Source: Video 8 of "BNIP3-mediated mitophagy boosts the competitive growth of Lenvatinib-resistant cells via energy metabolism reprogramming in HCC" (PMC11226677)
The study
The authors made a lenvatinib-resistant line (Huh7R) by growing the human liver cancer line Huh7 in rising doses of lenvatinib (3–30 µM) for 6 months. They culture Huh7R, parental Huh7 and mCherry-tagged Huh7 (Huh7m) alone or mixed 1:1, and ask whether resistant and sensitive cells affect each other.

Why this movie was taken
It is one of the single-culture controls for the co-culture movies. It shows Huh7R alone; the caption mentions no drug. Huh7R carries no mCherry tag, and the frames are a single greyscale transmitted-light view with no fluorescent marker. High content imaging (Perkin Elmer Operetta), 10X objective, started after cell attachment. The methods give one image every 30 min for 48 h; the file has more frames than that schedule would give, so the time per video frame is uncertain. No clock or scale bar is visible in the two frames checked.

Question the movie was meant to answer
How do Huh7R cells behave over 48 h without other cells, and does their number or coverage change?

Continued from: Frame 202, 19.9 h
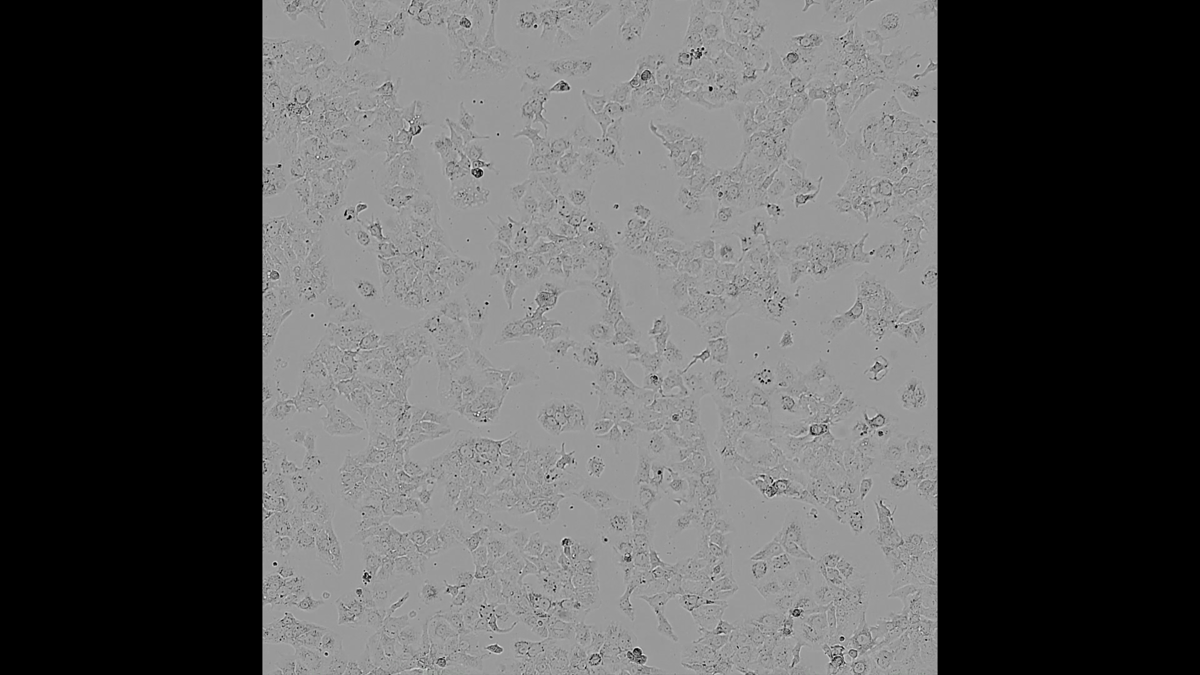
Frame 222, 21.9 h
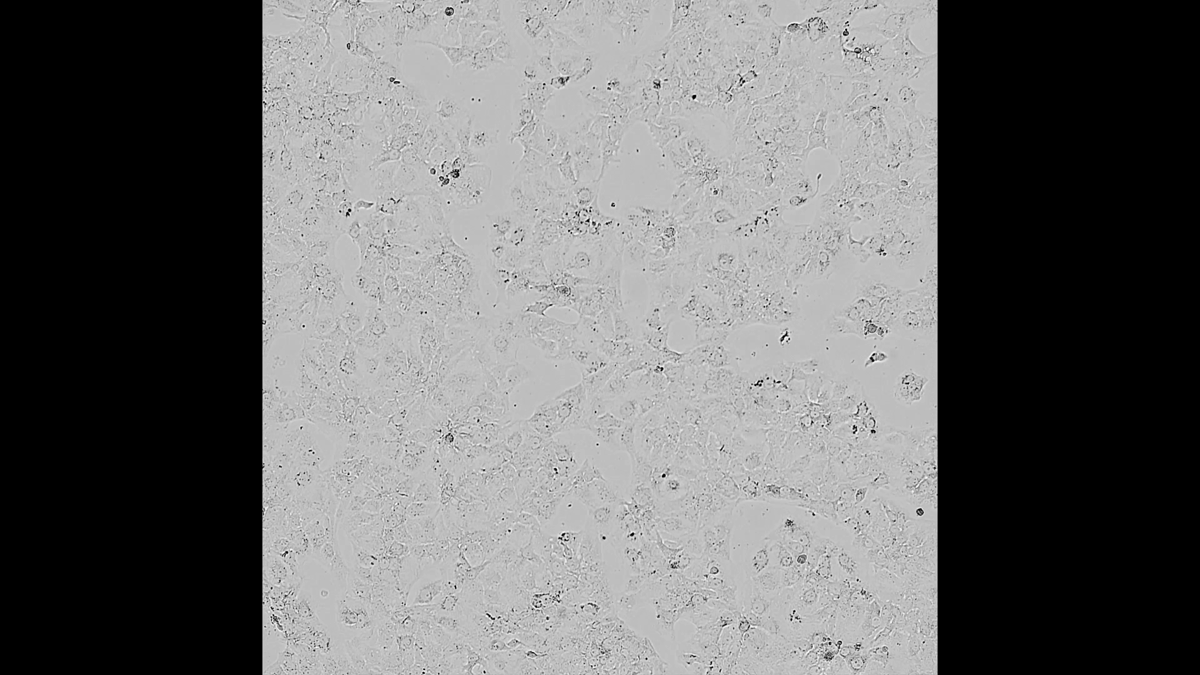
The Huh7R cells keep cycling through most of this interval, then appear in one step as a much more continuous, flatter layer. Before the step, changes are local: the compact cluster near the lower edge disappears as a rounded group, probably by respreading. A cell in the central strand becomes a dark ring by about 20.5 h and gives way to smaller, flattening pieces in the next exposure, a likely division. A granular cell at the right draws in and gains a crisp refractile margin, perhaps entering mitosis.

At the last exposure, islands have merged across the field, and open gaps fall from about 30% of the area to about 16%. Persistent landmarks, including the isolated granular cell at the right, show this is the same field. The same step occurs at the same point in the sibling cultures of this study, so recording probably stopped for all of them, perhaps for a medium change. The field also loses as much likeness to itself as it normally does in roughly 10 to 16 h; changed lighting makes that an upper estimate, but division, migration and lamellipodial spreading clearly had time to act. The growth rate cannot be read from this step, and true culture age now exceeds the labels.

The dark ball below the upper-left island stayed unsplit until the step, making normal mitosis unlikely; several dark bodies now lie there, consistent with death and fragmentation.

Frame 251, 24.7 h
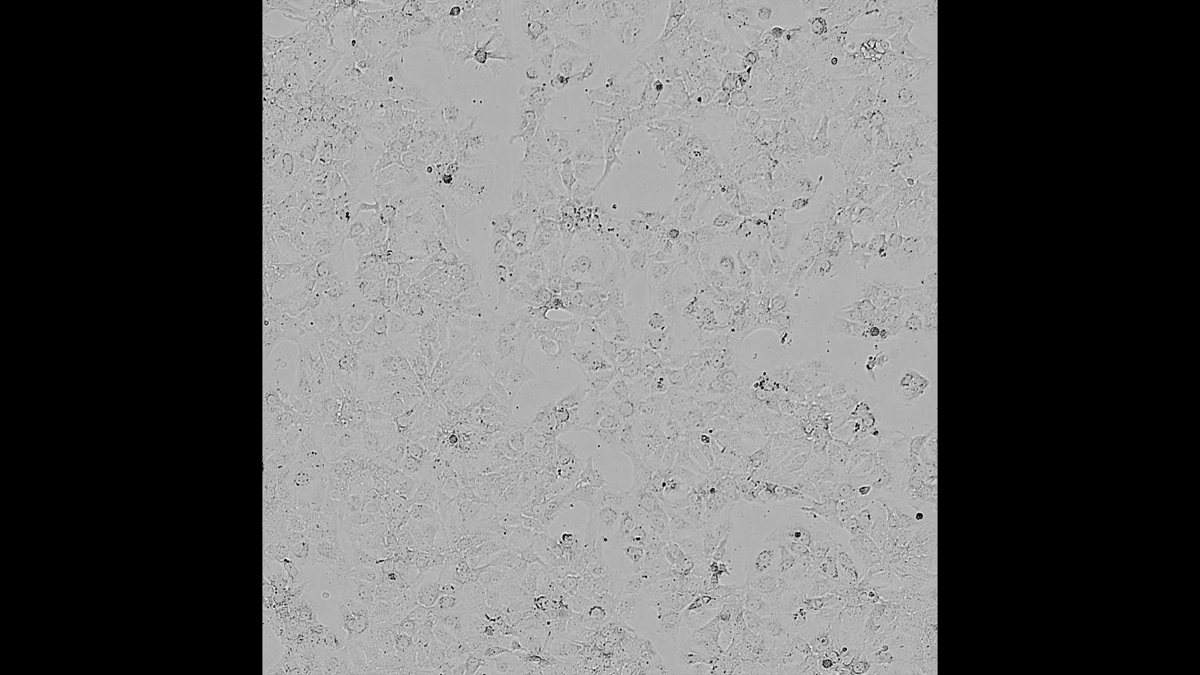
The Huh7R cells are now mainly remodelling within a nearly connected layer, where several spread cells contract while the gaps narrow only slowly. At the edge of an upper-left island, a flat cell draws in over about an hour and a half on the label clock and becomes a star-shaped body. Its thin processes are probably retraction fibres, left where integrin adhesions outlast actomyosin contraction, and it neither splits nor respreads. In the lower-right sheet, a pale round cell becomes spiky and then dark and crumpled, while another shrinks into a small lumpy body. Stress or early death is possible, though similar contractions reversed earlier. A triangular cell nearby rounds up, perhaps for mitosis.

A round cell in the lower island vanishes as such by the next exposure, by respreading or detaching. The dark bodies below the upper-left island dwindle, consistent with fragments dispersing.

Open gaps shrink only from about 16% to 13% of the field over nearly three hours, whereas the earlier single step removed almost half of the open area. That contrast supports unrecorded time behind the sudden closure.

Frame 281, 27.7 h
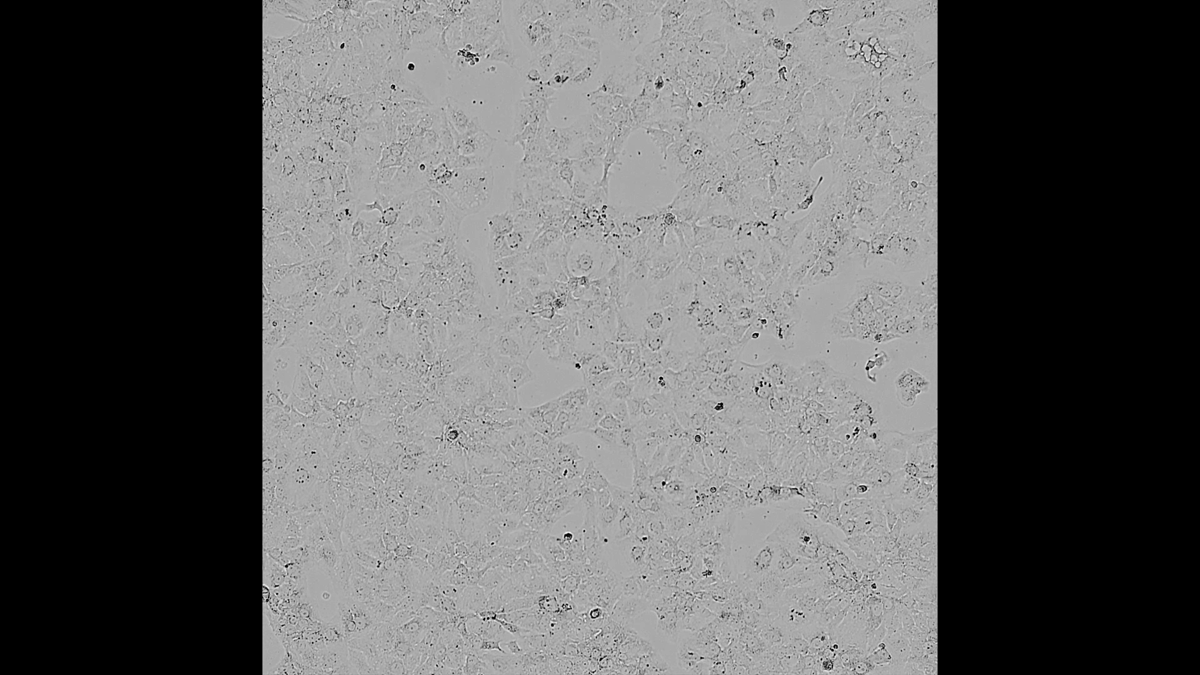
The Huh7R layer is now losing more cells than I can see it gain, yet its remaining cells still spread, and open gaps narrow from about 13% to 11% of the field. The star-shaped cell at the upper-left island stays contracted for over two hours on the label clock, draws in its processes, then becomes a cluster of dark blebs by the last exposure. This suggests apoptosis, where caspase-driven actomyosin contraction breaks a cell apart, so its earlier retraction probably preceded death. In the right-hand sheet, a granular patch darkens and clumps, then a dark body separates and moves away across intact neighbours, probably a dead cell or fragment being shed. The crumpled cell in the lower-right sheet shrinks further without respreading, making recovery less likely.

Neighbours close a small oval gap in the central sheet, probably by lamellipodial spreading, and nibble at the larger gaps. Spread cells can therefore add cover even while some die. At upper right, a compact foamy cluster expands to roughly twice its area as a rosette of large clear compartments, possibly swelling vacuoles in a stressed cell. I could not follow any clear division.

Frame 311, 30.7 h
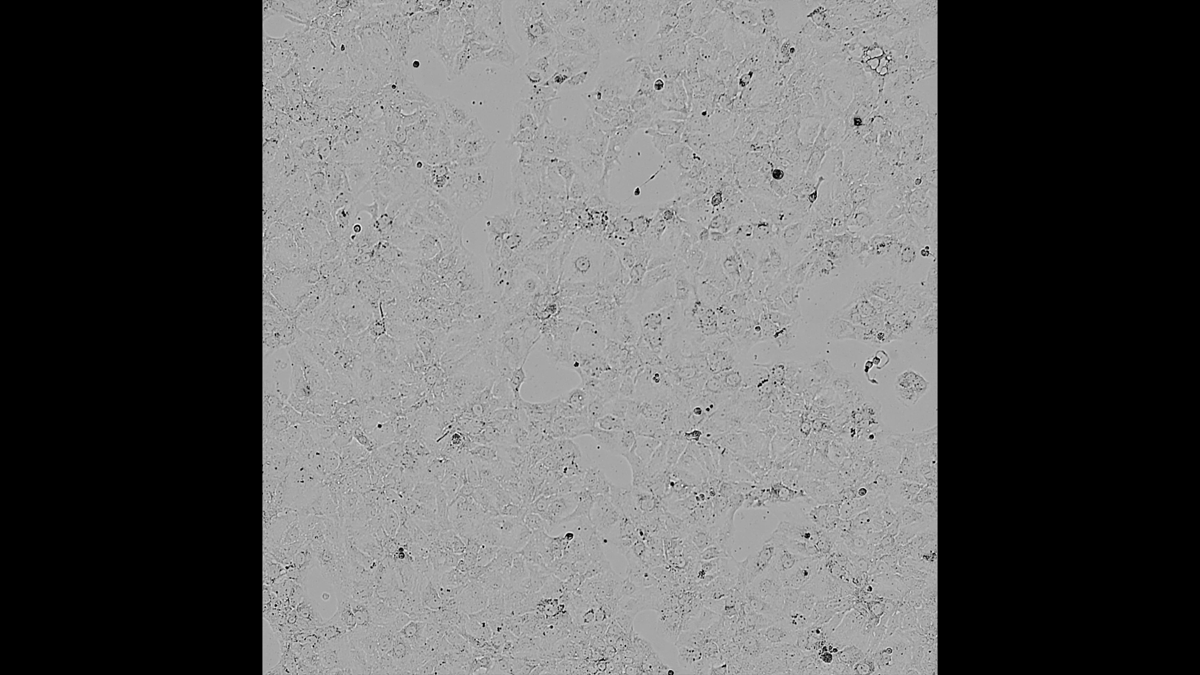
Death and probable division now run side by side in a Huh7R layer that stays almost fully connected. The blebbed star-shaped cell at the upper-left island breaks into fragments that disperse within about an hour and a half on the label clock, strengthening the apoptosis reading. At upper right, a dark round body appears on the sheet and shifts slowly, then apparently much farther in the last step, across intact neighbours, so it has probably lost its adhesions.

In the right-hand sheet, one flat cell turns granular, rounds into a dark ball, becomes a two-lobed clump and is gone as a rounded body by the next exposure; division with respreading is likeliest, though detachment is possible. Another cell above it has just contracted, perhaps entering mitosis.

A compact body leaves the sheet beside the upper-central gap and moves out into the gap, trailing a thin tether. At first it covers more than a cell's width in half an hour and then slows, while attached cells nearby barely shift. That is too fast for their crawling, so it is more likely a shed cell or fragment drifting on a strand. The central gap grows rounder while its area stays much the same, probably as actomyosin tension smooths its margin. The vacuole rosette shrinks, so its swelling has not continued.

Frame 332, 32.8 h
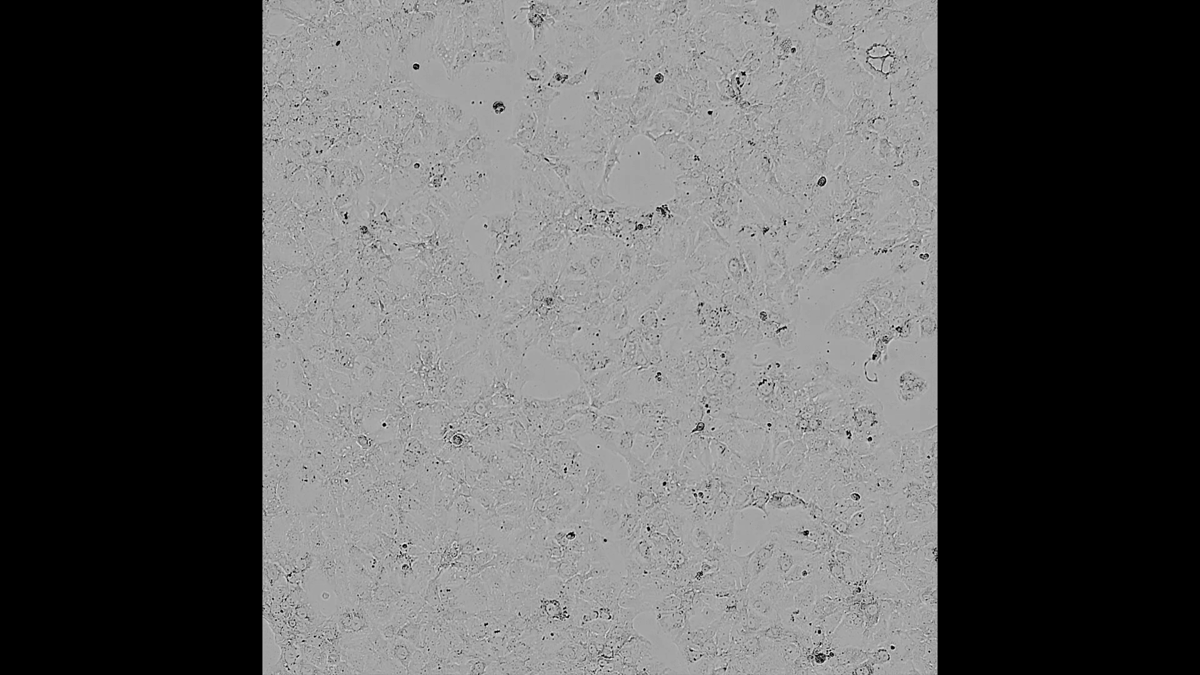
The Huh7R layer keeps turning over locally while its gaps narrow from about 9% to 8% of the field. In the upper-central gap, the tethered body reaches the opposite margin and its tether then disappears. It stops dead there and keeps the same place, so it has probably lodged against the margin, though reattachment is possible. A round cell beside it later breaks into dark blebs, consistent with early apoptosis. The dark round bodies over the upper-right sheet shift and vanish by about 32 h while cells beneath stay spread, supporting loss of adhesion. A body of the same size then turns up in the upper-left gap, perhaps the same loose cell carried across.

A tapered cell in the upper-right sheet slowly loses its processes and rounds over about two hours without dividing, slow for mitotic entry. Nearby, a granular, contracted cell flattens again, by division or recovery.

The central gap keeps nearly the same area, so neighbours advance mainly elsewhere. The vacuole rosette holds its overall size but now has fewer, larger compartments, probably through fusion.

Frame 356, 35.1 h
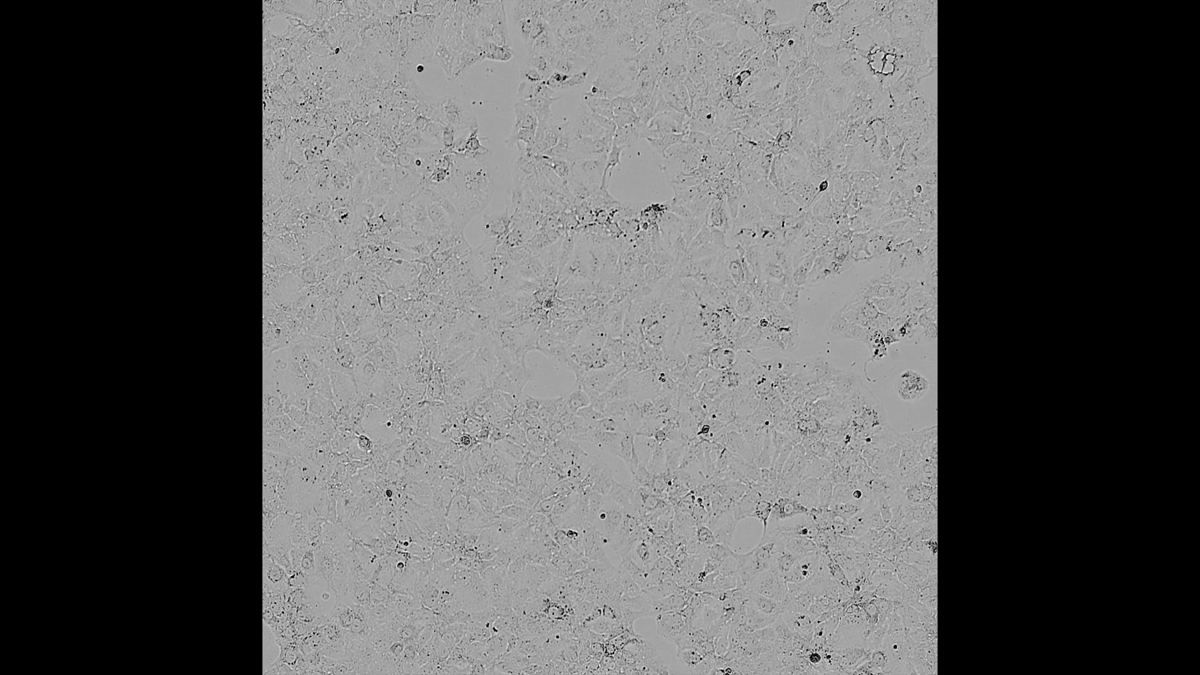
Huh7R cells near open spaces are contracting and sometimes re-extending, while the nearly connected layer keeps closing its gaps, from about 8% to 6% of the field. The tapered cell in the upper-right sheet, which had rounded up, regrows thin processes at both ends without dividing. That makes its rounding look like reversible actomyosin contraction, not mitotic entry.

A flat cell below it draws into a spiky star, and another contracts at the edge of the upper-left sheet, probably against adhesions that have not yet released. Beside the right-hand gap, a beaded, tailed cell pulls into a dark, lumpy cluster, leaving only a faint thread, consistent with death but unproven.

The round bodies in the upper-left gap and over the upper sheet vanish by 33.6 h with cells beneath intact, so they were probably loose. The vacuole rosette widens, then loses about a quarter of its outline and looks scalloped while keeping several compartments, perhaps by partial emptying or contraction. The central gap narrows slightly and the upper-central gap by about a fifth, probably as lamellipodia advance from their margins. I could not follow a clear division.

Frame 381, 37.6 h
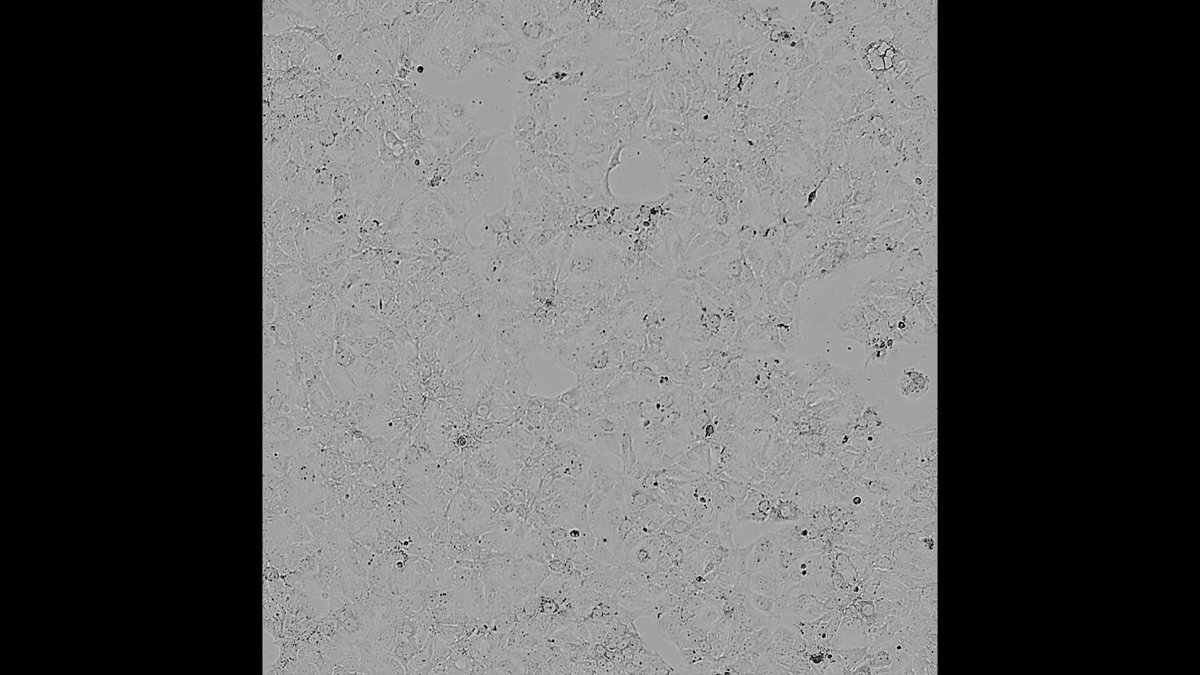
Huh7R cells are recovering from several contractions while fragmentation continues locally, and gaps still shrink slightly, to about 5% of the field. The spiky cells noted at the upper-left sheet edge and in the upper-right sheet flatten again within the first exposures, probably as adhesion and protrusion resume. A rounded cell in the lower-left sheet also respreads after about an hour without clear daughters. The tapered upper-right cell elongates into a spindle and shifts position, further weakening the mitosis reading.

Fragmentation advances elsewhere. The blebbed cluster below the upper-central gap separates into scattered bodies, strengthening the apoptosis reading, and a dark ball near the lower right edge turns lumpy. The long-lived isolated granular cell becomes scalloped, possibly from stress.

The vacuole rosette regains about a fifth of its outline and shows new partitions, so its shrinkage was not lasting. Cells advance into the small lower-right gap, while the upper-central gap gains a smooth, curved margin, perhaps under actomyosin tension. Round bodies seen in only one exposure are probably loose cells or fragments.

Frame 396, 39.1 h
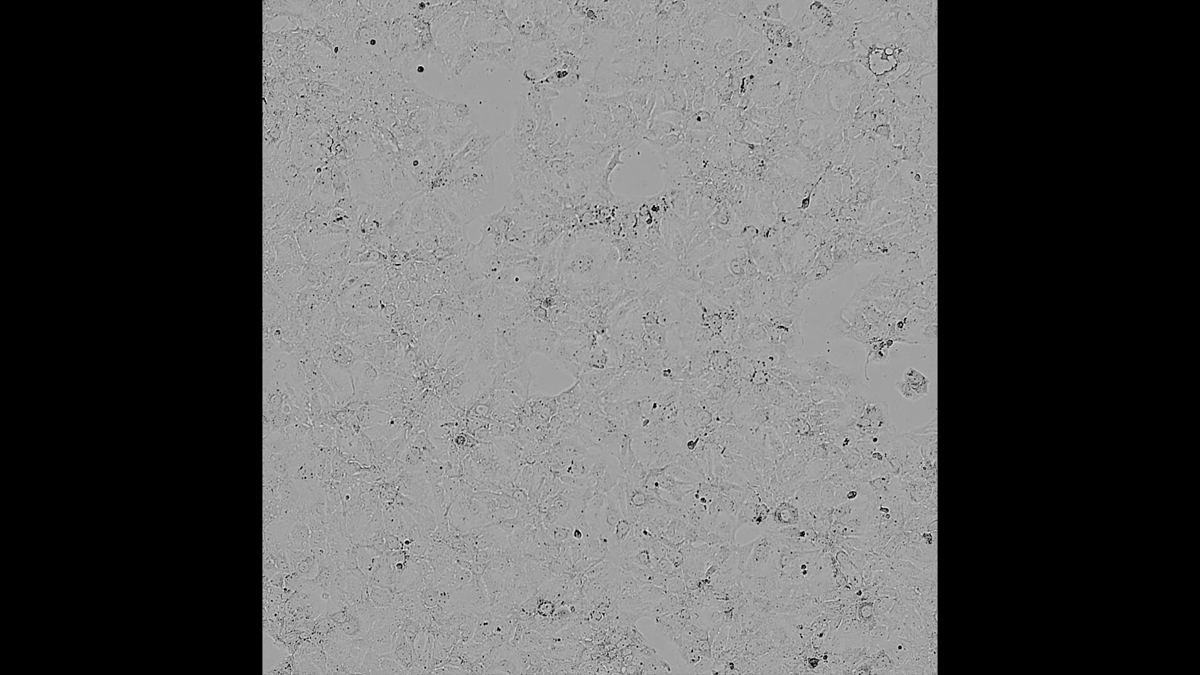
Huh7R cells are still contracting, moving and sometimes respreading in a layer whose overall coverage holds. In the lower-central sheet, a cell-sized granular body appears as a dark ball at 38.4 h and is gone by the next exposure, as is a smaller one beside the central gap. Either cells contracted and respread quickly, perhaps around mitosis, or loose bodies drifted through; I see no clear daughters. In the upper-left sheet, a pale, rounded pair flattens, possibly daughters leaving mitosis.

A dark oval cell in the lower-right sheet shifts position and draws out a short tail, while the upper-right spindle moves away from its lengthening rear process. Both fit myosin pulling the body forward while rear adhesions hold. Nearby, one of two neighbouring granular cells collapses into a dark, lumpy cluster while the other stays intact, possibly early apoptosis.

The vacuole rosette loses its partitions stepwise, leaving one large open compartment, as expected if its vacuoles fuse.

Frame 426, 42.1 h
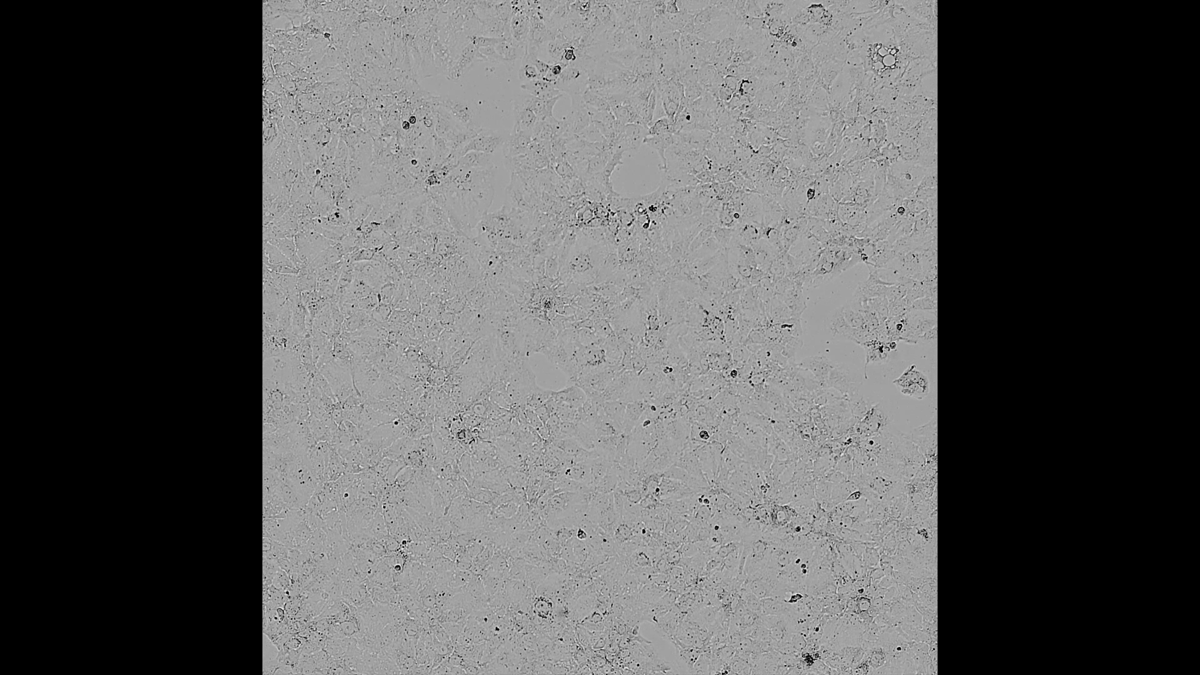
Huh7R cells are still rounding, retracting and spreading in a nearly full layer, and neighbours seal the small lower-right gap by about 40 h, probably by lamellipodial spreading. Coverage elsewhere changes little.

The upper-right spindle loses its long rear process and becomes a ball, and the tailed oval cell in the lower-right sheet does the same, as expected when rear adhesions release and actomyosin pulls the cell in. Neither divides. Above the oval cell, a dark body appears, rounds, turns angular and is gone from its place by 41.6 h, so it may have respread or detached. A pale, crumpled cell near the lower-right edge contracts and darkens, its fate still open.

In the upper-left sheet, a round body precedes a dark pair, perhaps daughters, but they have not spread. The collapsed granular cell loosens into a paler patch, so early apoptosis is now less certain. The vacuole rosette shrinks and shows several compartments again, so its single large one was not an endpoint.

